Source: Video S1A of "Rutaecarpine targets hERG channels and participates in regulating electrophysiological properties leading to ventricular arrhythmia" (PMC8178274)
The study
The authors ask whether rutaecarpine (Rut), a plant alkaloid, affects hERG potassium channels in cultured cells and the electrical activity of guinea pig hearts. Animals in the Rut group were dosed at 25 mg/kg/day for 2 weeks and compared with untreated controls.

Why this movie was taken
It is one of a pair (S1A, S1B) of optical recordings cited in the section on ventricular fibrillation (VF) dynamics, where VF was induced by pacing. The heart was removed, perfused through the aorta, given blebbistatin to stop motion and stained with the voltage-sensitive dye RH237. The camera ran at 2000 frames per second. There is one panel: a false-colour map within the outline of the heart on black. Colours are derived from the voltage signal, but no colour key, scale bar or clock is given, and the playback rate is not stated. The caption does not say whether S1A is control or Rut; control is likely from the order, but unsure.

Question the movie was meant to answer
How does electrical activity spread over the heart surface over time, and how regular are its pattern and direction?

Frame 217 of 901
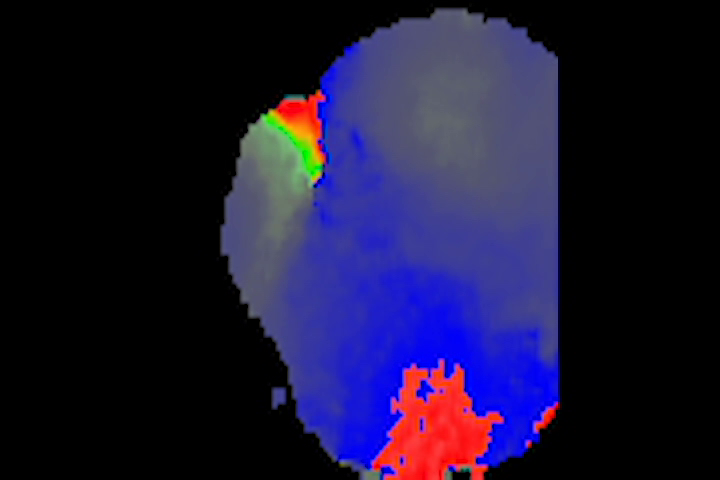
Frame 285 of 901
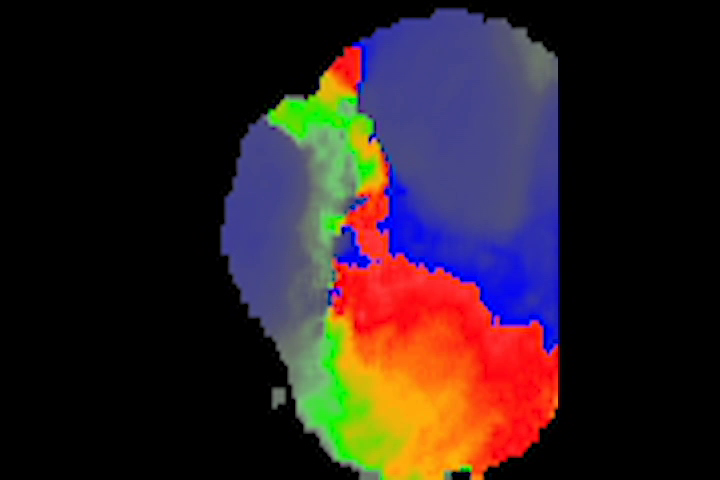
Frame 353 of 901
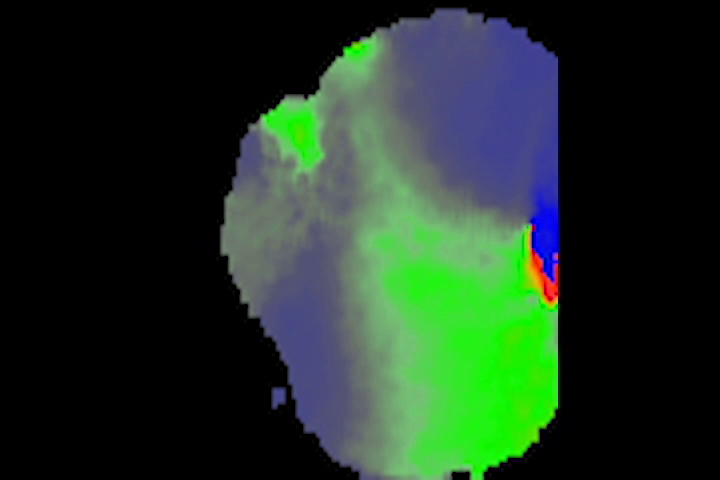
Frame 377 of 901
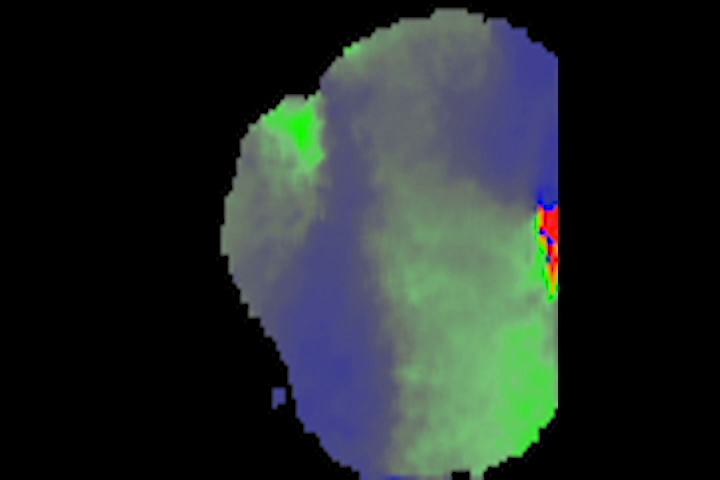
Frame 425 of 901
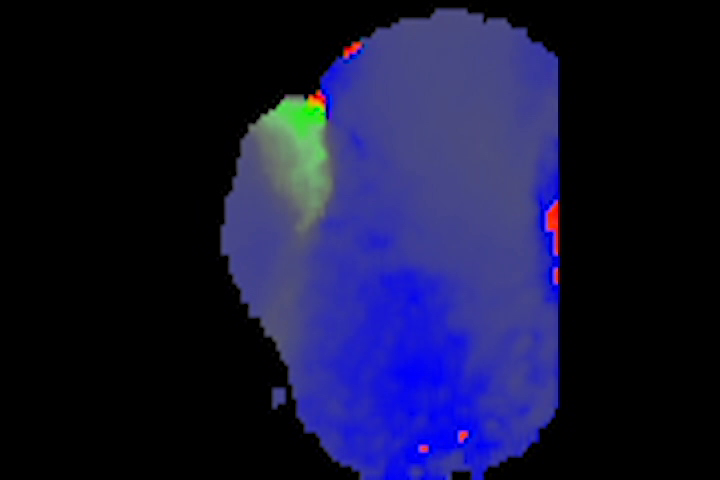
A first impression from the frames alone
One fixed core site lags at the end of a cycle and is then among the first to enter the next, at all four onsets. Seen: a spot at nearly the same position holds an earlier class than its neighbours late in the cycle (155, 386, 798-803) and is then among the first tissue in the next cycle's first class (181, 438, 618-619, 823-849). It takes part whether the onset is a large reversal (181, 618) or a near-synchronous start (438, 823). The notes describe varying start sites and miss this shared one. Inference: a local patch with longer repolarisation, poor coupling, a breakthrough from deep or Purkinje tissue, or a vessel could hold late and then seed or reveal the next activation. Alternatively, a chronically shallow signal could make calculated phase turn back first at that spot. A fixed site would mean the pattern is more anchored than the front shapes suggest.

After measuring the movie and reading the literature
Fixed heart spot only appears to fire first
In one movie of a fibrillating control heart, a spot near the tip changes colour ahead of its surroundings at all four cycle starts, but in three of the four the colours run backwards there and no lasting lead follows, so the apparent early firing is most likely a by-product of how phase is calculated, with the cause at that spot untested.

The movie shows phase, not voltage: colours run red, orange, green, grey, blue and back to red as tissue goes through its cycle. The first reader saw a spot near the apex that holds an early colour late in the cycle, then turns red among the first. In this one control heart that is right at four of four onsets: the spot is within the earliest 1.4% of core tissue and lags its surroundings by 0.3-0.7 rad just before. It is one of two such sites.

The order of colours changes the meaning. At three of four onsets the spot never passes through blue. It runs backwards from grey-green to red, while tissue to its left and above runs forwards. At the other onset it runs forwards, in a quick turn of 2.3 rad. Either way it ends near the same point of the scale and the difference then fades.

Does it lead afterwards? As tissue leaves red in the next three cycles, the spot is ahead of the ring median in three of nine measures, level in one and behind in five. A lasting lead of 20 file frames would have been detected in eight of nine; one of 10 frames often would not. The strongest contrary value is one level in one cycle, where it is 10 frames ahead of most of the ring.

A trajectory passing close to the centre of the phase plane explains lag, flip and lead together. Fitted onset by onset, a displaced-centre model gives an offset above 1 for the three reversals and below 1 for the forward onset. Tested on held-out onsets it beats a time shift in three of four and fails at the forward one. Why the trajectory nears the centre is unknown. Phase jitter is not raised at the spot, so a permanently weak signal is not supported; offset, mixing of two out-of-step regions, or true local block remain. Raw traces would decide.

Fixed-place reversals also occur in the one other movie, from a Rut heart, more often than shifted maps predict, and the S1A camera position is normal there. Fig 7C shows a twin blue dot at the matching place without comment; Figs 5 and 6 add nothing on it. The nearest paper opened, PMC8494009, already describes abrupt phase steps at block lines.

So the observation stands, seeding of the cycle is not supported, and the reader's phase-turns-back alternative is supported in direction but not in its proposed cause.

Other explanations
1. Real local block or a second small deflection, splitting the local signal (about 0.17). For: the spot lies on a phase step; normal jitter argues against mere weak signal; published block lines do this. Against: not separable from mixing or offset here.
2. Focal breakthrough or Purkinje source seeding the cycle (about 0.07). For: fixed site early in 4 of 4; forward at onset 2; ahead of 90% of the ring by 10 frames at one level of one cycle; a short lead cannot be excluded. Against: backward in 3 of 4; behind or level in 6 of 9 later measures.
3. Longer local action potential that holds late (about 0.03). For: lag before 4 of 4 onsets. Against: small until just before the flip.
4. Sensor or video fault (about 0.01). Against: spans several blocks, many frames, and absent at that pixel in S1B.

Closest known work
Nearest: PMC8494009 (opened), Hilbert phase in optically mapped rabbit hearts (n=6): abrupt phase steps at conduction-block lines, where over 99% of detected PSs lie, and smoothing that places points in the forbidden centre of state space. Same: abrupt step, near-centre states. What is left as new: only a small spot whose half-turn changes sign between cycles, in one heart.
PMC13705599 (opened): Hilbert phase gives erroneous defects near wavefronts; false detections. No recurring spot.
PMC9901579 (opened): Hilbert phase fails for non-periodic signals; false-positive origins screened. No per-site reversal.
PMC5362653 (opened): signals filtered, normalised and made zero-mean before phase.
PMC8718715 (opened): phase maps prone to noise and processing artefacts.
PMC9275727 (abstract only): phase-defect detection.

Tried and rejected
Chronic low amplitude by phase jitter: not supported. Held-out model: works in 3 of 4, fails at the forward onset. Model at core and right-hand points: poor (own-fit errors 0.18-0.56) and often worse than a time shift; k above 1 also occurs in the core at two onsets, so k is not specific to the spot. Fastest-jump map: not specific (67th-88th percentile). PS counts on decoded phase: 30-77 per frame at onsets, dominated by noise at the colour wrap, so no claim on PS counts is made. Backward first entry is not confined to the spot: wide core patches at onsets 1 and 3, little at onsets 2 and 4. Blending and sensor fault rejected. No paper on a fixed breakthrough site in guinea pig VF found.

